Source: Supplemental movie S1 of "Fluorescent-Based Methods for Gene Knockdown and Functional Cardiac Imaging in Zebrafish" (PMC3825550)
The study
The authors inject zebrafish embryos with morpholinos (MO, antisense oligonucleotides) against cardiac troponin T (tnnt2a), together with a control MO carrying the red fluorophore lissamine (Lis-MO) to estimate how much MO each living embryo received, and examine the heart.

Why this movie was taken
It is one of three control movies for a set on a splice-blocking tnnt2a MO. The embryo, from the poorly pigmented nacre line, was injected at the 1-4-cell stage with 20 µM control MO, which has no target in the zebrafish genome, and filmed at 60 h post-fertilization. It is a single-panel, greyscale bright-field view on an inverted microscope, focused on the pericardial area; no fluorescent marker is shown. The three controls probably differ in lissamine signal, but the level for this embryo is not stated. There are 117 frames; no clock or scale bar is visible in the first and last frames, and the frame interval of this file is not stated.

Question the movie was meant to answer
What do the form and motion of the heart look like in an embryo given the control MO?

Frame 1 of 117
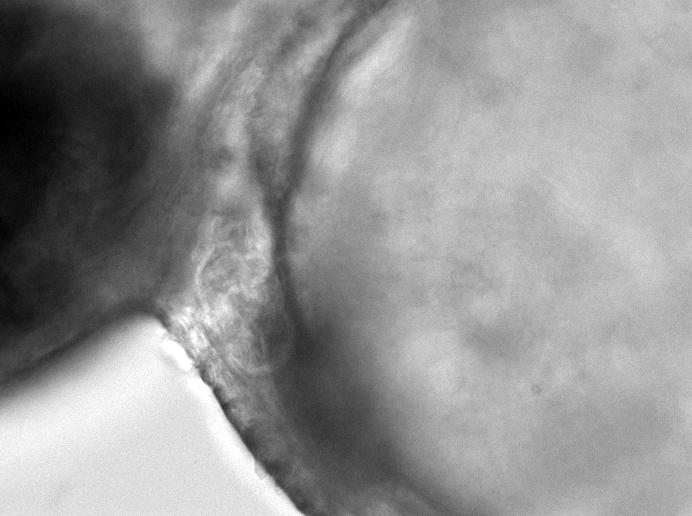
The heart of this 60-hour embryo sits in the pericardial cavity, wedged between the head, whose dark mass probably includes the eye (nacre fish lose skin melanophores but keep retinal pigment), and the large, smooth yolk. By this age a zebrafish heart normally has a thin-walled atrium that collects blood returning over the yolk and passes it through the atrioventricular canal to a thicker ventricle, which ejects it toward the gill arches. Each beat depends on calcium binding the troponin complex on cardiomyocyte thin filaments; troponin T, encoded by tnnt2a, anchors that complex to tropomyosin. In other work, losing it leaves the heart silent, and fluid then swells the pericardium. The control morpholino has no target in the genome, so troponin T should be made normally, and this embryo tests whether injection alone disturbs heart form or beating.

In this frame the cavity is narrow, and the heart fills much of the space between ventral body wall and yolk, arguing against marked oedema. Curved wall outlines lie toward the head and, more faintly, against the yolk; they probably belong to the two chambers, but I cannot yet assign them. A single frame cannot show whether the heart is contracting or at which phase.

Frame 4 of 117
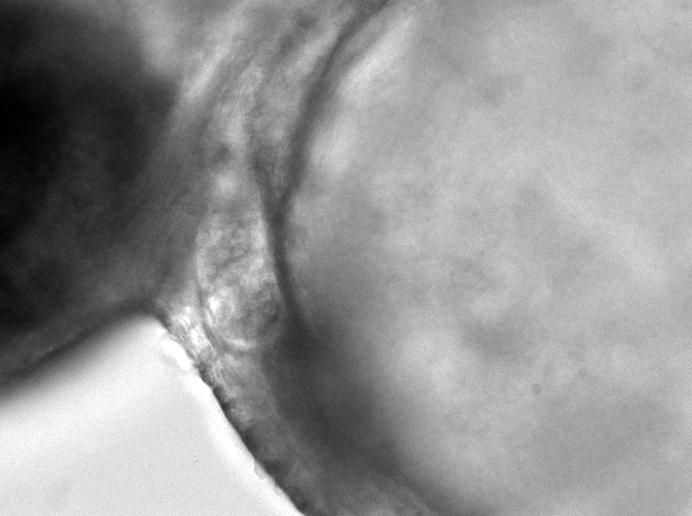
The heart is beating: its muscle wall changes shape while the yolk margin and ventral body wall stay put, so the motion comes from the heart itself rather than from drift or a body twitch. The free end furthest into the pericardial cavity pulls back, mostly in the first step and then by smaller amounts. Meanwhile, the two separate outlines, one toward the head and one fainter against the yolk, merge into a smoother, more compact oval.

The free end is therefore probably contracting and emptying. The head-side wall does not bulge outward over these frames, so nothing yet shows that the expelled blood is filling the head-side part; it may leave by a route outside this plane. The chambers overlap in this view, and the heart may also be turning or shifting through focus, so I cannot yet name the phase.

Movement of this kind requires working thin filaments, so the cardiomyocytes evidently have enough functional troponin T to contract, as expected with a targetless morpholino. This interval does not show a full cycle, so rate and rhythm remain unknown.

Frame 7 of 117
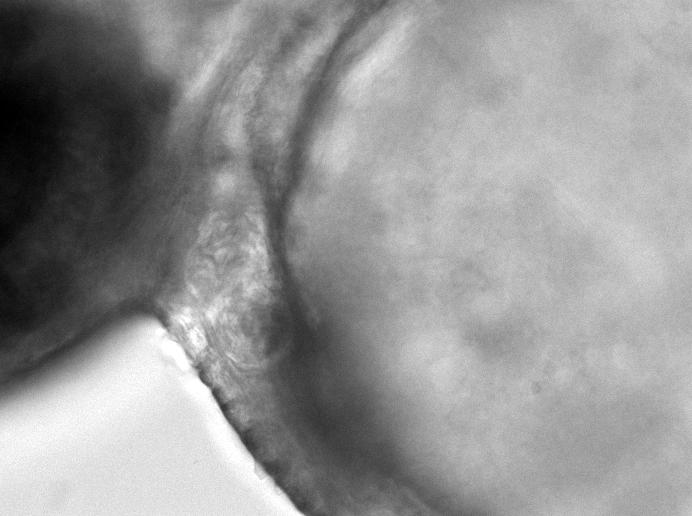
The heart now begins to relax and refill: the retraction of its free end stops, then reverses. The two regions do not move together. First the part nearer the head bulges outward, and a notch forms between it and the still-compact free-end part. In the last step, the free-end part widens and extends deeper into the pericardial cavity, with its outline blurring as expected for fast-moving wall or blood.

The notch may mark the atrioventricular boundary, and this order would fit one chamber filling before its blood passes to the next. Overlap and rotation could produce a similar outline, so I still cannot name the chambers.

The reversal matters because a beat needs release as well as force: as calcium falls, troponin and tropomyosin block actin again, letting cardiomyocytes lengthen. Contraction followed by re-expansion supports working thin filaments in this control. The cavity remains narrow, without evident oedema. Rate and rhythm still require repeated cycles.

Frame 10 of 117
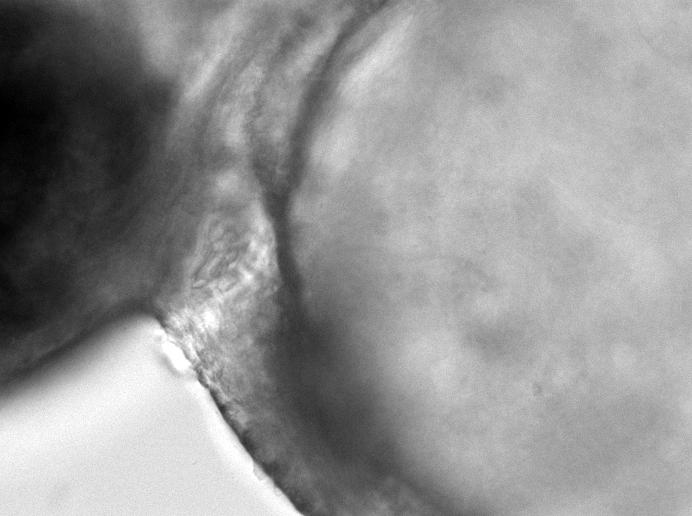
The heart fills in both of its visible regions, and then the head-side part begins to draw in while the free end is still extending. In the first step the head-side part swells abruptly to its widest and the free end's rounded border pushes deeper into the pericardial cavity. The head-side part stays wide for another frame and narrows only in the last step, when the free end still advances and its edge fades until I cannot place it. The filling heart presses on its surroundings: the ventral body wall is pushed slightly outward through the whole interval.

The swollen head-side part fills with sharp, fold-like lines whose arrangement changes from frame to frame, as expected of packed blood cells moving through it; wall folds are less likely, since the lines are already strong while the wall is stretched. A diagonal band now separates the regions.

The two regions are thus mostly in step, with the head-side part leading. This short lead would fit a head-side atrium starting to contract and topping up a relaxed ventricle, the delay normally coming from slow electrical conduction at the atrioventricular canal. Heart rotation through the focal plane could contribute, and I cannot follow blood across the junction, so these chamber names remain provisional.

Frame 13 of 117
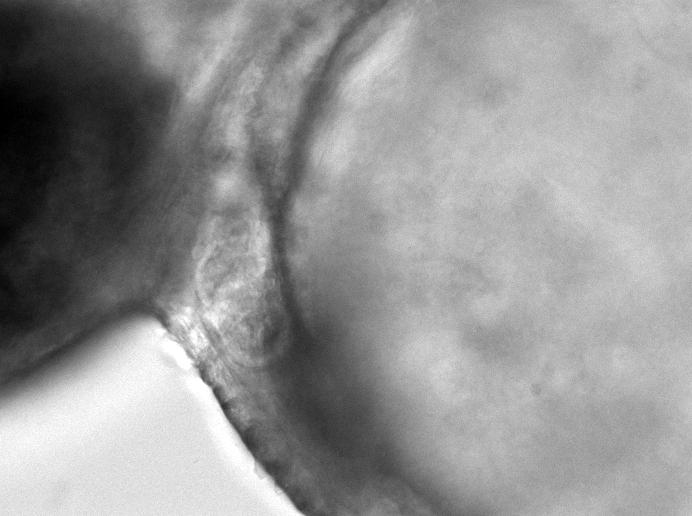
The free-end chamber, provisionally the ventricle, turns from filling to contracting, following the head-side part, which was already drawing in. The free end's edge is at first blurred and extended; then a pale, rounded rim, probably its muscle wall, comes into view against the yolk and pulls back around darker, textured contents, perhaps blood cells. The ventral body wall, which the full heart had pushed outward, springs back from the first step, so the contraction probably starts before the rim can be seen. The head-side part continues to narrow and loses its fold-like lines, and its head-side wall sharpens into a smooth curve. That is what emptying of its blood cells would look like, and it shows no sign of refilling yet. Rotation through focus could also sharpen these walls, and I cannot see blood crossing between chambers.

The paired outlines, one toward the head and a fainter one against the yolk, recall the first frame, and the free end is again retracting. The heart has therefore probably completed one cycle in about 12 frames, though regularity needs more beats and the unknown frame interval prevents a rate in beats per minute. Renewed contraction after relaxation further supports functional troponin T.

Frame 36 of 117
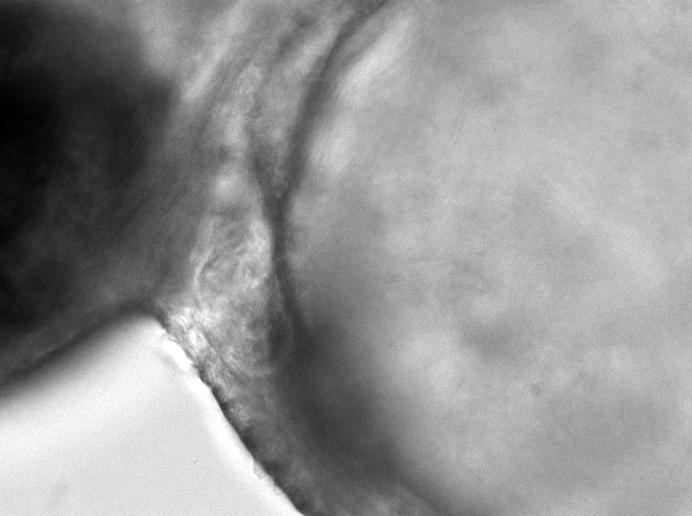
The heart keeps a steady beat: each region fills and empties in the same order, and the free end returns to nearly the same faint, extended outline every 12 frames or so. That makes about two beats over this interval, close to the earlier estimate. In the latest beat, the free end draws in over several frames into a compact oval while the head-side part stays rounded. A notch then separates them, and the free end re-expands abruptly as the head-side part fills with fold-like lines. Such order probably reflects regular pacemaking.

Alternation alone cannot tell which chamber feeds the other, but the order offers a clue. The head-side part narrows a frame or two before the free end retracts, whereas about ten frames pass from the free end's retraction to the next head-side narrowing. The zebrafish heart already delays conduction between atrium and ventricle from 36 h (PMC8558220), and such a delay should be the shorter gap. That leans toward a head-side atrium, yet the regions overlap and may turn through focus, and the yolk-side free end could still be the atrium, so I cannot name the chambers securely.

The pericardial cavity remains narrow without evident oedema, so repeated contraction and relaxation still argue that the control morpholino spares troponin T function.

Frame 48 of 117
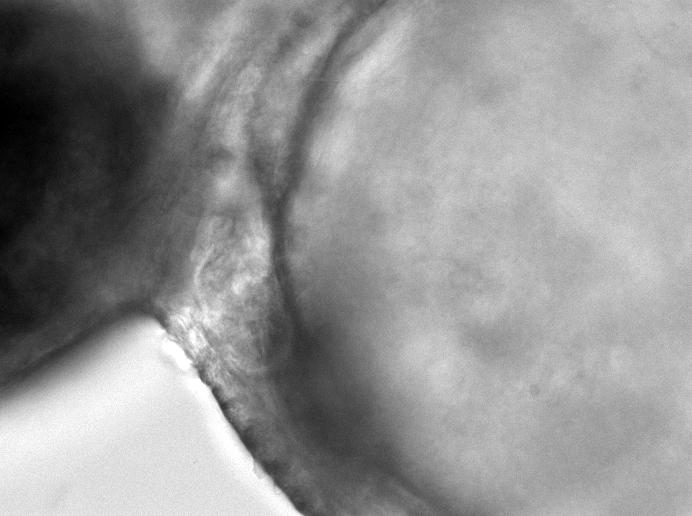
The heart completes one more full beat and comes back to almost the same state: the pale rim of the free end lies nearly where it was 12 frames earlier. This matches the previous spacing and suggests the pacemaker is still firing regularly. The free end draws in within a few frames to a compact oval with a distinct, double-contoured wall around dark contents. That wall could be heart muscle with its inner endocardial lining, though focus may add to the doubling. A waist then appears, and the free end expands abruptly while fold-like lines fill the head-side part, before both settle back to the starting outline.

Beat depth and resting size show no visible decline, and the cavity stays narrow, so there is no sign of weakening or oedema. Zebrafish hearts at this age usually beat 2 to 3 times per second, but this file gives no interval to test that. The chambers still cannot be named.

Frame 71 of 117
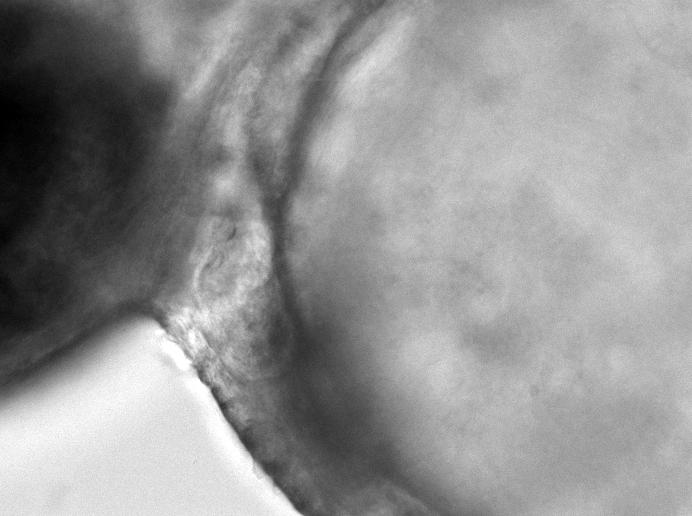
The heart keeps its rhythm and shows no sign of tiring: after 23 frames it is back near its earlier state, with the free end's faint rim again extended along the yolk. That fits two beats of 11 to 12 frames each, matching the earlier spacing and suggesting steady pacemaker firing.

The latest beat is uneven in speed. The free end shortens within about two frames, stays compact and sharply walled for roughly four more, then re-expands abruptly as the head-side part fills with fold-like lines. The plateau probably reflects the cardiac action potential, whose prolonged calcium entry keeps troponin from blocking actin; release follows as calcium is cleared. No calcium signal is recorded here, so this is inference.

A diagonal boundary stays visible between the two regions even when the free end is compact, fitting an atrioventricular junction, though overlapping walls could look similar. The pericardial cavity remains narrow, so control morpholino injection still shows no evident harm to heart form or beating.

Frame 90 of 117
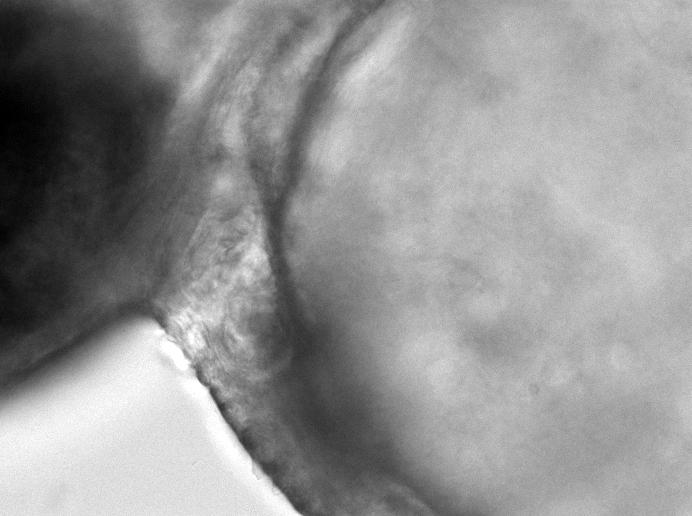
The heart keeps the same beat, and the current frame catches it as contraction gives way to relaxation: the head-side part broadens and fills with fold-like lines while the free end starts to spread. Its outline was almost identical 12 frames earlier, and the state of the previous frame also returned after 12 frames, so the pacemaker still appears regular. As before, the free end shortens quickly, holds compact for a few frames, then lets go abruptly.

The fold-like lines are strongest while the head-side part is broad, and they fade as it narrows. Their arrangement differs from the one seen at the same stage 12 frames earlier, although the wall outline repeats. Folds of the wall should return in the same place each beat, so the lines are most likely blood cells, a fresh set of which fills this part each time. The heart is then probably taking in blood with each beat and not just twitching, though I cannot track individual cells or measure flow.

Stroke size, wall outline and the narrow pericardial cavity show no clear change. Repeated contraction and release without evident oedema are what preserved troponin T function would give. The chambers remain unnamed.

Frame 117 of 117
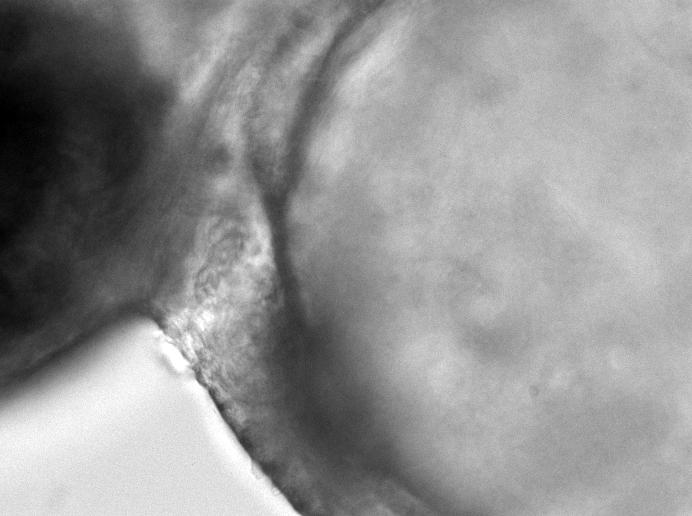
The heart ends the movie as it began, beating regularly: the final relaxed outline matches the one 12 frames earlier, and the relaxing state of the previous frame returns after 24 frames, or two beats. In the last beat, the free end shortens within about three frames, holds a compact, sharply walled oval, then loosens. As it re-expands along the yolk, the head-side part fills with fold-like lines that weaken by the end. Regular pacemaking with conducted, out-of-phase contraction is the likely cause.

Stroke size, wall form and the narrow pericardial cavity show no clear change across roughly ten beats, so this control heart contracts and relaxes without visible weakening or oedema. That is the baseline against which tnnt2a knockdown can be judged, since loss of troponin T should reduce or stop this motion. Troponin T itself and blood output are not measured here, the chambers remain unnamed, and true heart rate needs the missing frame interval.

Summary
The embryonic heart is a pump of two linked chambers. Pacemaker cells start each beat, and slow conduction between the chambers makes them work in turn. Calcium acting on troponin switches cardiomyocyte filaments on and off (known from other work; no calcium or protein is recorded here).

In this control embryo the heart beats throughout, completing about ten cycles in 117 frames, one every 11.8 frames. It is fullest, pushing the ventral body wall outward, at frames 10, 21, 33, 45, 57, 69, 80, 92, 104 and 116. Within each cycle the free end shortens over a few frames, stays compact, then re-expands abruptly. The head-side part swells as that re-expansion begins, is widest a frame or two before the free end, and narrows while the free end goes on extending (frames 7 to 10). The two regions thus run mostly in step, with the head-side part leading. When swollen it fills with fine lines and grains that are arranged differently in every beat, most likely blood cells (frames 8, 20, 103). The pericardial cavity stays narrow, and neither beat size nor wall form visibly declines; the body wall is displaced by the same amount in all ten beats, within about a tenth. With no frame interval, times remain in frames.

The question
With the control morpholino, the heart is compact, has smoothly curved walls in at least two regions, and lies in a narrow pericardial cavity without evident oedema (frames 1, 36, 71, 117). It contracts and relaxes rhythmically, one region slightly ahead of the other (frames 4 to 13, repeated throughout), and probably takes in blood each time. The movie answers clearly that the heart beats regularly and shows no gross deformity. Two other control embryos of the same set also beat steadily, while one given the splice-blocking tnnt2a morpholino with strong lissamine signal shows no rhythmic heart motion, so the beat seen here is what that knockdown removes. The movie answers form and function only partly: overlapping walls prevent secure naming of chambers, and ejection, blood flow and rate in beats per minute cannot be measured. Without an uninjected comparison, it cannot exclude subtle injection effects or establish that troponin T levels are normal.

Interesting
The beat interval varies by no more than about one frame across ten cycles, suggesting stable pacemaking and reliable conduction. I am fairly sure of the regularity, but frame spacing limits its precision. Faster, timestamped imaging with a calcium or voltage reporter would test it.

The head-side part narrows one or two frames before the free end, which leans toward a head-side atrium feeding a free-end ventricle. I am fairly sure of the order and unsure of the names: in one sibling control the part deeper in the cavity seems to lead instead, so position is a poor guide, and rotation through focus could contribute. Labelling atrium and ventricle separately would settle it.

The free end holds compact for several frames and then releases abruptly. This could reflect the action potential plateau, or a delay before refilling. I am moderately sure of the pattern and unsure of the cause, since rotation through focus could mimic it. Light-sheet imaging of labelled myocardium and calcium would separate these.

The ventral body wall and the dark tissue along the yolk both shift away from the heart with each beat, furthest when the free end is most extended, and spring back as it contracts. The filling heart probably pushes on its snug cavity. I am fairly sure of the timing; a pull on the heart's attachments could add to it. Labelling the pericardium, or stopping the beat reversibly, would show how much of the motion comes from the heart.

